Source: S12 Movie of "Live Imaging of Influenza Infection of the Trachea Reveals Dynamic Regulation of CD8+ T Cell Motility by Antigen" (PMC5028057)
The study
The authors use multiphoton microscopy through the surgically exposed trachea of living, anaesthetised, ventilated and warmed mice to follow CD8+ T cells on different days after influenza infection, and test what influences their movement.

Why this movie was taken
It is the day 10 member of a set of 3D animations covering days 6 to 10. C57BL/6 mice received spleen cells from OT-I x GFP donors, whose CD8+ T cells recognise an ovalbumin peptide, and were then infected intranasally with influenza X31-OVA-I, which carries that peptide. Green: transferred OT-I-GFP CD8+ T cells. White/grey: second harmonic signal from the outer collagen sheath of the trachea. A title card ("DAY 10") comes first, then a single 3D view in a bounding box. The reconstruction is rotated, so changes of viewpoint are not tissue movement. A 100 µm scale label and a time label lie at the lower edge, partly cut off; the frame interval is not stated.

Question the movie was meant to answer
Where in depth do the T cells lie relative to the outer collagen sheath, and how do they move on day 10?

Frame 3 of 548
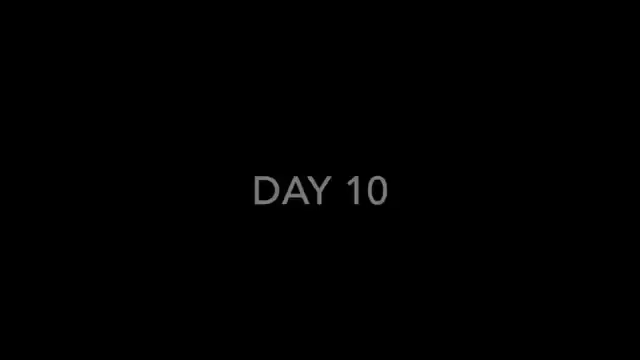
The system is the wall of an influenza-infected mouse trachea and the CD8+ T cells that patrol it. From lumen outward, the wall consists of an epithelium, where influenza mainly replicates, a basement membrane, a lamina propria with vessels and stromal cells, and an outer sheath of fibrillar collagen, which generates second harmonic signal without any label. OT-I T cells carry a receptor for an ovalbumin peptide presented on MHC class I. Because X31-OVA-I encodes that peptide, infected cells can display it, and the transferred GFP-expressing cells can recognise and kill them. In influenza infection generally, such cells are primed and expand in draining lymph nodes, leave the blood in inflamed airway, and crawl through the tissue by actin-driven amoeboid motility, slowing or stopping when they engage antigen.

By day 10 in mouse influenza, infectious virus is usually cleared or nearly so, so these effectors are probably moving from killing toward surveillance, with some dying and some becoming resident memory cells. The movie will ask how deep they lie beneath the collagen and whether they still migrate or have settled. This frame is only the "DAY 10" title card, which fixes the stage of infection; no cell or collagen is visible yet, so their position and movement remain open.

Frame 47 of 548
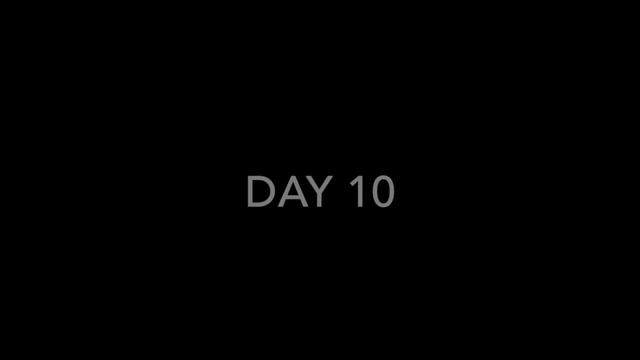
The tracheal wall and its T cells have not come into view yet: only the day 10 title is shown and it is now fading, so this interval says nothing about where the OT-I cells lie or whether they move.

Once the volume appears, the collagen sheath will serve as the depth reference. Because the objective looks in from outside the exposed trachea, OT-I cells on the luminal side of the second harmonic layer would be in the lamina propria or epithelium, where contact with formerly infected cells is possible, whereas cells within or outside the layer would be in the adventitia. Movement will need the same care: a crawling T cell should change shape and shift relative to both the collagen and its neighbours, while rotation of the reconstruction carries all of them together. Cells that stay put could be holding antigen, adhering as early resident cells, or dying, and position alone would not separate these.

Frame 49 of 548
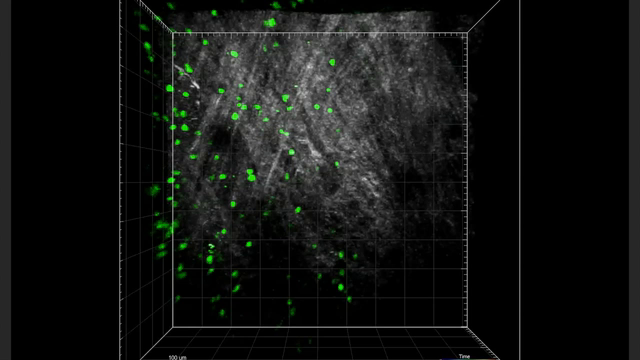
By day 10 the tracheal wall still holds many OT-I cells: several dozen GFP-positive cells come into view, mostly as separate, compact bodies with a few touching pairs. Persistence after probable viral clearance suggests that these effectors are surviving or being retained, although recent arrival from blood cannot be excluded. Their mostly rounded outlines would suit cells that have paused or settled, whereas crawling T cells are often elongated, but shape in one view cannot establish speed.

The second harmonic signal shows the sheath as a mesh of fine collagen with some thicker bundles, the kind of scaffold that resists stretch. OT-I cells overlap this mesh and also occupy areas where it is faint. They are scarce on one flank, perhaps from patchy infection or recruitment, or because the curved wall was sampled at different depths. Seen nearly face-on, the cells cannot yet be placed inside or outside the sheath, and no migration can be judged.

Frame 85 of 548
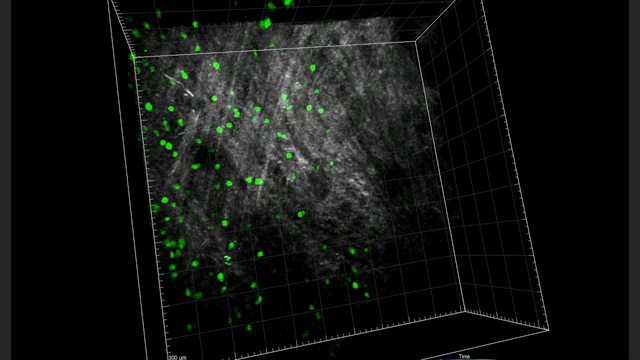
The OT-I cells are spread through a depth of tracheal wall that is at least partly separate from the collagen sheath. As the viewpoint swings, many cells slide the same way across the second harmonic mesh, by differing amounts, which is parallax between layers. This suggests a population occupying tissue next to the fibrous sheath, probably the lamina propria or epithelium on its luminal side, although an adventitial position needs a more edge-on view to exclude.

The earlier "touching pairs" need caution: one pair near a thick collagen bundle turns from stacked to side by side, and what looked like a single cell resolves into two, so apparent contacts can be overlaps in depth. These smooth shifts follow the rotation, and no cell clearly elongates or crawls on its own path. The cells therefore remain compact and scattered, but whether they are arrested or simply shown at a fixed time point is still open.

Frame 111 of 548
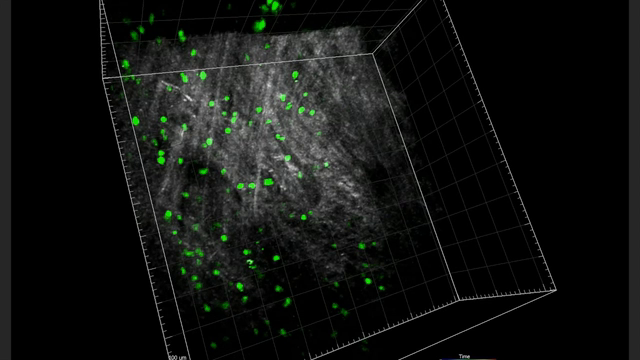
The OT-I cells seem to occupy several depths of the tracheal wall rather than one sheet. As the view tilts further, cells shift by different amounts against the same collagen. In a row of three beside the thick bundle, the middle cell separates from one neighbour as it closes on the other, and the third passes from one side of the bundle to the other. A pair near the sparse-collagen edge also swings from diagonal to stacked. Such layering would fit T cells distributed through lamina propria and perhaps epithelium, but the viewpoint is still too oblique to decide which side of the sheath they occupy.

These changes are smooth and follow the turning volume, so they do not show crawling. The cells I can follow keep compact outlines, with no clear protrusion, division or loss. That suits either settled cells or a volume held at one time point, so motility remains untested.

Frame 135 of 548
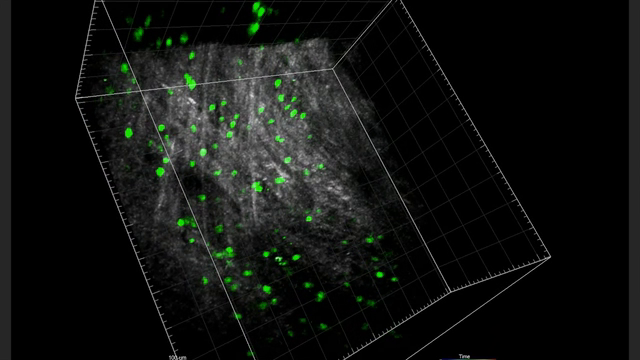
The OT-I cells still show no migration of their own, and the turning volume strengthens the case that they occupy several depths of the tracheal wall. In the row beside the thick collagen bundle, two cells that were side by side steadily converge until they overlap across the bundle, while the third stays apart. Two cells near the far edge of the sheath likewise close into an apparent clump. Neither is evidence of T cells meeting or clustering: smooth convergence during rotation fits cells passing in front of one another.

Several cells now look oval with a similar slant. Crawling T cells also elongate, but a shared direction is more likely the poorer axial resolution of multiphoton imaging coming into view than polarization. Other cells project beyond the sheath's far edge, consistent with tissue off the collagen layer, probably the luminal side, though this angle cannot confirm which face they lie on.

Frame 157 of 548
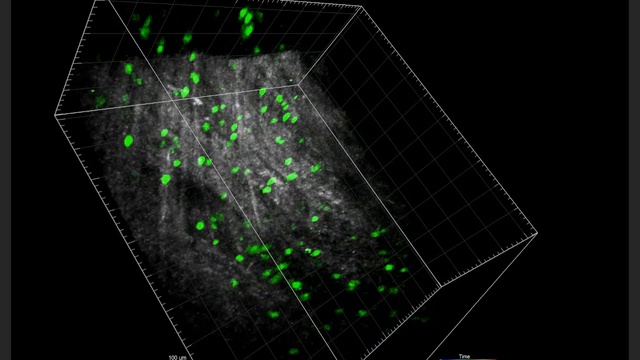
The OT-I cells still give no sign of crawling, and the apparent clump across the thick collagen bundle was indeed an overlap. Its two cells draw smoothly apart as the volume turns, ending as two slanted ovals beside their third neighbour, so they lie at different depths and there was no cluster that formed and dispersed.

The shared slant is now clearer across much of the population, including the cells beyond the sheath's cut edge. T cells migrating through inflamed tissue usually point in varied directions, so this alignment supports axial blur over polarization.

Where the second harmonic signal fades, many OT-I cells slide farther across the mesh than the fibres themselves shift. They therefore probably sit in a layer off the collagen, with lamina propria or epithelium the likeliest site. Which face they occupy is still unproven, and if the volume is held at one time point, their stillness says nothing about motility.

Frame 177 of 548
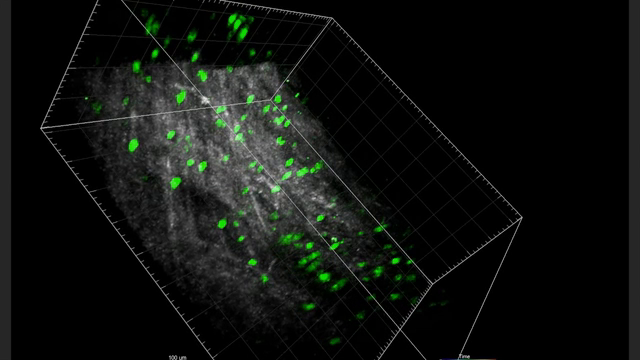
The OT-I population resolves further into layers, and still no cell migrates on its own. Where collagen is sparse, dim, smeared cells slide past brighter, compact ones, and both shift against the nearby fibres, so at least two depths are occupied there. Multiphoton signal generally weakens and blurs with depth, so the dim cells are probably farther from the objective, on the luminal side of the sheath. This favours lamina propria or epithelium for some of the population, though low GFP or damaged cells could also look dim.

The dim cells now crowd into a band of parallel ovals, and cells beside the thick bundle line up in a chain. Both arise smoothly as the volume turns, so neither shows swarming or migration along collagen. The apparent clump beyond the far edge opens into three slanted ovals that stay close across viewpoints. They may be true neighbours, perhaps around a local antigen or chemokine source, but contact is unproven.

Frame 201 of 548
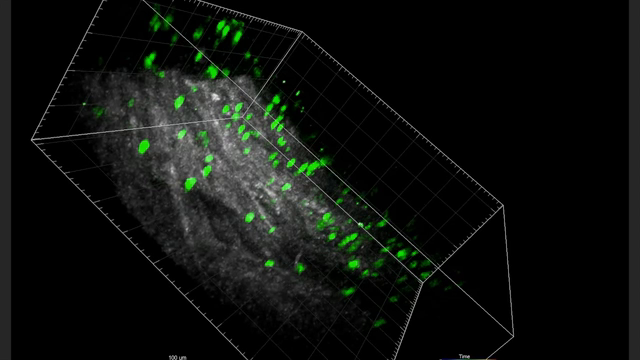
The OT-I cells now look mostly one-sided relative to the sheath. As the volume turns toward edge-on, many shift past the collagen's flank and others stand clear of its far edge, while almost none appear beyond the opposite flank. A population spread evenly across both faces should project on both sides. This strengthens the case for a layer on one face, probably lamina propria or epithelium on the luminal side, though which face is luminal remains an inference. The dim cells slide farther across the fibres than several bright, compact cells, which fits their lying farther from the sheath, while the bright ones may be in or close to it.

The row by the flank compresses but persists, and the trio beyond the far edge spreads slightly, so both remain candidates for true neighbours. The fibres look denser because the sheet is viewed more obliquely, not because collagen is being laid down. Every displacement is smooth and shared with the rotation, so migration remains untested.

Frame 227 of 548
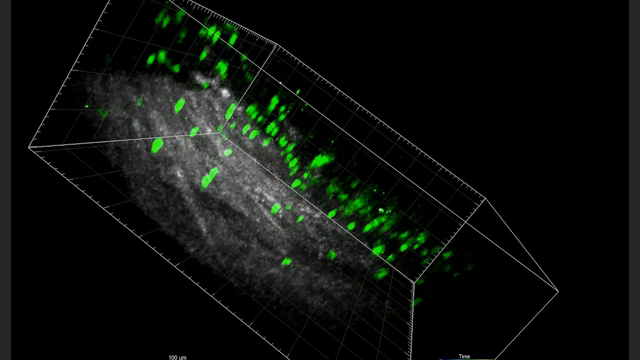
The OT-I population now lies mainly off one face of the sheath, as a single layer several cells deep. As the view swings toward edge-on, cells that overlay the mesh move out past its flank and form a band, leaving about ten bright, compact cells across the fibres. Parallax through the turn places most of these bright cells on the same side as the band, several cell diameters off the collagen, so they look like its inner edge seen against the sheath rather than a second, adventitial population. The clearest exception is a cell lying alone over the outer fibres, which is level with the collagen.

Within much of the band, dimmer, blurrier cells lie farther from the sheath, as expected if signal fades with depth. The authors describe their face-on movie of this same field as viewed from inside the trachea, and the T cells lie on the viewer's side there, so the layer is very probably luminal: lamina propria or epithelium.

Two bright cells by the thick bundle close into apparent contact, and another pair near the far edge merges into one outline. Both convergences track the rotation, so they show neither pairing nor migration, and motility remains untested.

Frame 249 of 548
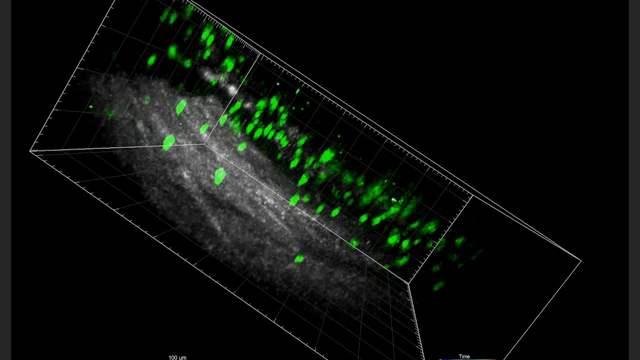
The OT-I population now looks more strongly concentrated in a layer off one face of the sheath. Several bright cells that lay over the fibres slide toward the flank as the view steepens, one ending almost at the margin of the cell band, as expected for cells that only projected onto the collagen. A handful still overlie the fibres well away from the band, but most of these shift like the band's inner cells and not like the fibres; the cell lying alone over the outer fibres is the best candidate for one within the sheath.

A darker strip opens between dense collagen and much of the band, consistent with a tissue layer between them. In the authors' day 7 reconstruction, large CD31-labelled vessels run between the sheath and the T cells, so vessels may occupy this strip too, although none are labelled here. Small second harmonic patches lie among the band's cells, so they are probably in collagen-containing tissue such as lamina propria, with the farther, blurrier cells perhaps nearer the epithelium.

The touching pair by the thick bundle fuses into one outline, again by overlap. No cell crawls independently of the rotation.

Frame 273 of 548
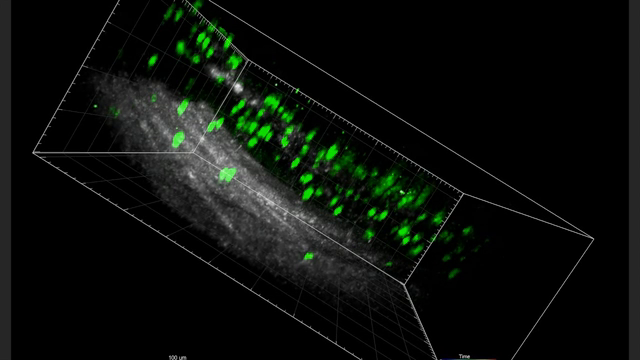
The OT-I population lies even more clearly in a layer separated from the outer sheath. As the view steepens, cells that still bordered the fibres, including one that sat almost at the band's margin, move clear of dense collagen, and the dark strip widens along much of the flank. Only a handful, plus a few faint ones at the sheath's end, still overlie the mesh. Most of the bright ones are still off the collagen in depth and overlie it only because the view is not fully edge-on; the cell alone over the outer fibres remains the best candidate for one inside the sheath. The collagen bows away from the band, so the T cells face its concave side. A tracheal wall curves around its lumen, which supports a luminal-side position.

The ovals slant across the layer, roughly along the depth edge of the volume, which further favours axial blur over polarization. The fused outline by the thick bundle begins to split into two lobes, as overlapping neighbours would. Weak second harmonic patches stay among the band's cells, keeping lamina propria plausible. All shifts track the rotation, so motility remains untested.

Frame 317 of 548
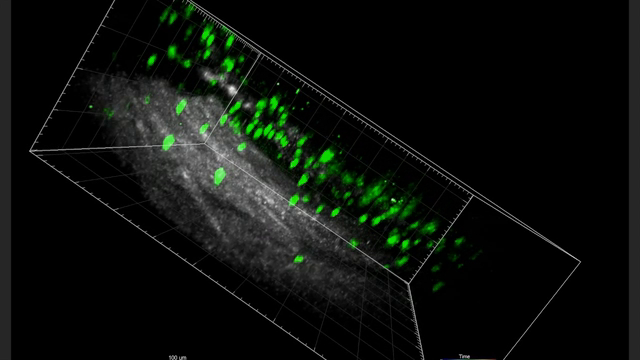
The OT-I population keeps its one-sided arrangement: most cells remain in a broad layer off one face of the sheath, with the dim, blurred cells farthest from the collagen, while only a few bright cells overlie the fibres. The strip between sheath and cells narrows as the view swings back, and several margin cells overlap the collagen edge again. Only the strip's apparent width has changed. Parallax keeps the two layers apart: most cells lie roughly eight cell diameters from the collagen and even the inner tenth about four or five, so a real, largely T-cell-free tissue layer separates them.

A crowded group beside the weak second harmonic patches opens into a row of separate ovals, so much of that crowding was overlap. The two-lobed outline by the thick bundle closes into one again, as overlapping neighbours would.

While the view barely turns at first, the cells hold position and shape; shifts grow once rotation speeds up. Even settled T cells usually alter shape, so the volume is held at one time point, leaving motility untested.

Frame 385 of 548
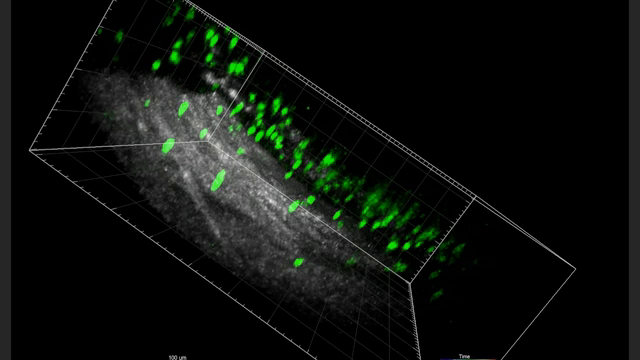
The tissue now shows its own behaviour: some OT-I cells crawl, while most shift little. The collagen barely changes viewpoint, yet part-way through the cells begin changing shape and position in discrete steps, five by the end, so time has started advancing; their earlier stillness belonged to a held time point.

The clearest mover leaves the inner margin of the cell band and progresses about two of its own lengths in this view, partly toward the sheath. It appears to close on a bright cell at the sheath's edge, but in the authors' face-on movie of the same recording the two lie far apart along the wall, so this is overlap in projection and not a meeting. Nearer the sheath's end, a margin cell becomes long and irregular, then resolves into two bodies; face-on, one of them crawls off along the wall. The outline by the thick bundle lengthens over several steps as two neighbouring cells separate slightly in this view.

The crowded row near the weak collagen patches largely holds its place. This mixture suits local surveillance, with slower cells adhering or perhaps sensing residual antigen. The layered arrangement persists, with no mass movement across the sheath. Speed cannot be calculated without the frame interval.

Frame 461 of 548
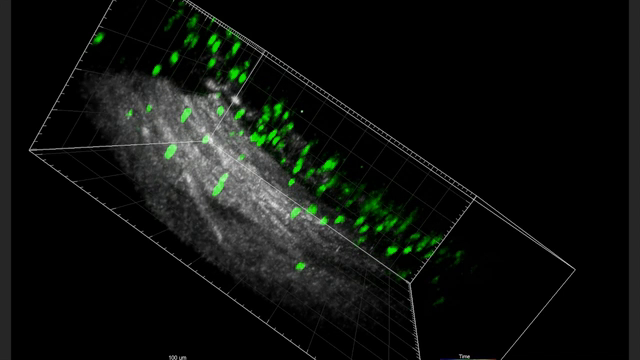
OT-I cells keep crawling within their layer, with no mass crossing of the sheath. The collagen and the bright cells over it drift slightly together, from tissue settling, breathing or residual motion, so only movements relative to them count as crawling. The first mover turns away and continues along the band's inner margin. A second cell emerges at the inner margin nearer the sheath's end and crawls about four of its own lengths toward the bright sheath-edge cell, ending beside it. Face-on, these two come within about two cell diameters of each other at similar depth, so this is a real close pass, though contact is unproven.

Another cell near the sheath's end becomes irregular, lengthens as it advances about a cell length, then rounds up and returns part of the way, as a T cell probing its surroundings might. One outer clump loosens while cells in the crowded row draw closer, so neighbours rearrange. The outline by the thick bundle stays two-lobed, as two cells would.

Most of the bright cells overlying the sheath barely move relative to the collagen; the majority lie off it at the band's inner edge, so dense matrix need not be what holds them, and adhesion or lingering antigen is as likely. A cell appearing at the sheath's end, at the edge of the imaged volume, may have crawled in or drifted into view.

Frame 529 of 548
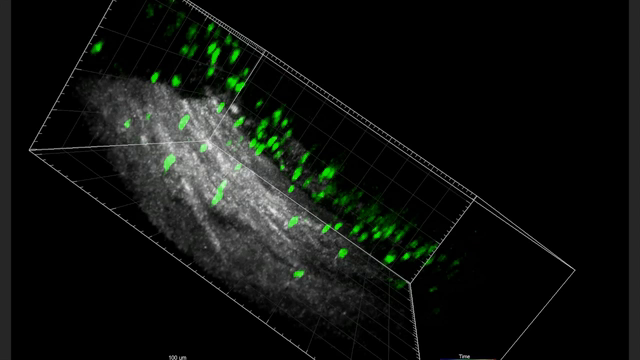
A few OT-I cells crawl actively along their layer while most patrol locally or stay put. The cell that had come beside the bright sheath-edge cell does not stop there: it passes on and travels about four of its own lengths in this view, then slows. The bright cell and the fibres share only a slight drift, so this is amoeboid migration. It appears to advance over the collagen, but depth worked out with the authors' face-on movie of the same recording shows it moving mainly parallel to the wall, closing on the sheath by only about one cell diameter and staying several diameters on its luminal side. It therefore crawls past the sheath rather than through it. Its brief pass argues against a stable contact and suits searching.

The first mover pauses at the inner margin, where it seems to join another cell; face-on the two lie apart, so that pairing is overlap. A further cell near the sheath's end shifts toward the collagen margin in this view, but in depth it stays well inside the T-cell layer.

The paired outline and the other cells overlying the sheath hold position, as does much of the crowded row. Such mixed behaviour suits surveillance after viral clearance, perhaps with some cells retained by adhesion or residual antigen.

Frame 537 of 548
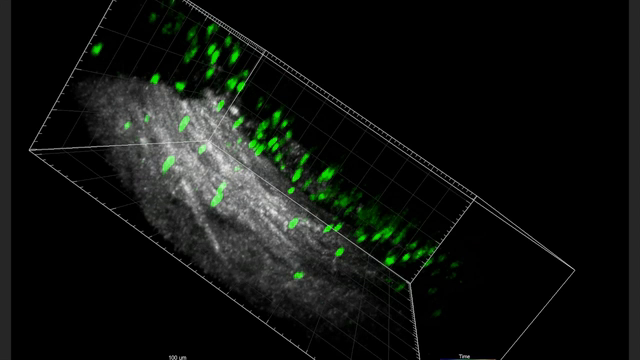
Most OT-I cells hold their places while a few keep adjusting locally, consistent with surveillance rather than directed traffic across the sheath. This interval adds only one time step. The bright cells over the sheath and the fibres share a slight drift. Against it, the cell that had crawled along the wall shifts about a third to half a cell length back toward where it came from and slants more, as a searching T cell might when it pauses and turns, although one short step cannot establish a reversal.

At the sheath's end, a compact cell flattens as it edges toward the collagen margin in this view, as a crawling T cell reshaping its actin cortex might; in depth it remains within the T-cell layer. A small, slowly fading cell overlying the dense fibres dims to a faint trace. It may be moving or dying, but with no visible fragmentation, and with the fibres brightening around it, dimming alone cannot separate these.

The paired outline by the thick bundle persists, so those two neighbours are probably held in place by adhesion. Nearly all cells still lie in the layer off the collagen.

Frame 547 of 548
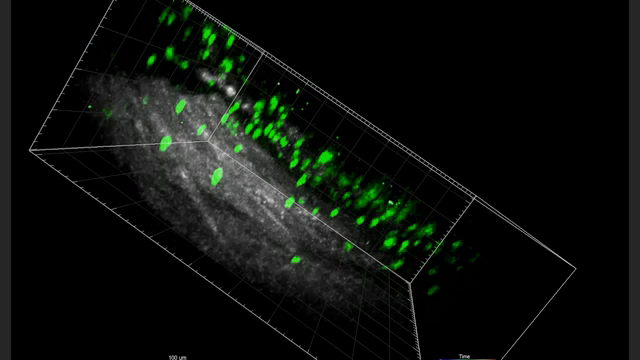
The last time point is held for most of this interval, then cells and collagen jump together in one abrupt step. T cells crawl individually, so this is not a burst of migration: the crowded row by the weak collagen patches reopens, the outline by the thick bundle is single again, and every cell returns to its place in the earlier held view. The animation has returned to its first time point.

The step therefore compares late with early tissue. The layered arrangement was kept throughout, with nearly all cells off the sheath. The bright cell overlying the fibres beyond the sheath-edge cell is absent from the early view because it crawled there along the T-cell layer. The isolated cell beyond the sheath's end is also absent early; it lies at the edge of the imaged volume, so crawling in or drift could explain it. Shared displacement of the tissue is about one cell length. The dimmer early second harmonic signal more likely reflects depth or focus than less collagen. Tiny GFP specks on the luminal side belong to the early tissue and could be cell fragments or noise.

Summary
In the influenza-infected trachea, OT-I CD8+ T cells can recognise infected cells that display ovalbumin peptide. By day 10 virus is usually nearly cleared, so persisting cells are probably shifting toward surveillance. Times are frame numbers because the interval is unstated. OT-I cells came into view at frame 49. Until about 340 the volume turned at one held time point, swinging back after about 275, so apparent pairing and clustering was mostly overlap. By 227 to 273 nearly all cells formed a layer several cells deep off the concave face of the collagen sheath. From 341 time advanced in 19 steps, about every 11 frames. Most cells stayed local, a few changed shape or rearranged, and two crawled many cell lengths along the layer. One passed a bright neighbour and went on over the fibres without entering them. The abrupt step at 547 is the return to the first time point.

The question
The movie answers depth well and movement partly. Of 67 cells whose depth could be worked out from parallax, two were level with the outer collagen and most lay roughly eight cell diameters to one side. Most bright cells seen over the fibres belong to the inner edge of this layer. The authors describe their face-on movie of this same recording as viewed from inside the trachea, with the T cells nearer the viewer, so the layer is very probably luminal: lamina propria or epithelium, neither labelled. Movement is mixed. Of 67 cells followed face-on for at least 12 of 20 time points, 56 stayed within about a cell diameter of their start; fast cells are harder to follow, so movers are undercounted. No cell was seen to cross the sheath. Speeds, and whether day 10 differs from earlier days, cannot be judged without the time interval.

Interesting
1. Most cells stayed put while a few crawled far (341 to 537). Adhesion, residual antigen or early residency could hold the slow ones. I am confident of the difference and unsure why. In influenza-infected lung, T cells at day 10 moved faster than at day 8 and crawled along collagen fibres [PMC3606384], so the trachea may retain cells differently. CD103 binds epithelial E-cadherin and CD49a binds collagen [PMC8462271]; stain for both and block each during imaging.

2. One cell crawled more than ten cell diameters along the wall, passed within about two diameters of a bright neighbour at about 453 to 464, and did not stay. This suits searching better than stable engagement. Confidence in the path is good because two views agree, but it is one cell. Labelling antigen-presenting cells and vessels would show what such cells follow.

3. A largely T-cell-free layer about four to eight cell diameters thick separates the sheath from the cells. In the day 7 companion reconstruction, large CD31-labelled vessels run in this space, so vessels probably fill part of it; cartilage could also exclude T cells. Confidence in the gap is good, in its contents low. Staining day 10 sections for CD31, aggrecan, EpCAM and laminin would identify the layers.

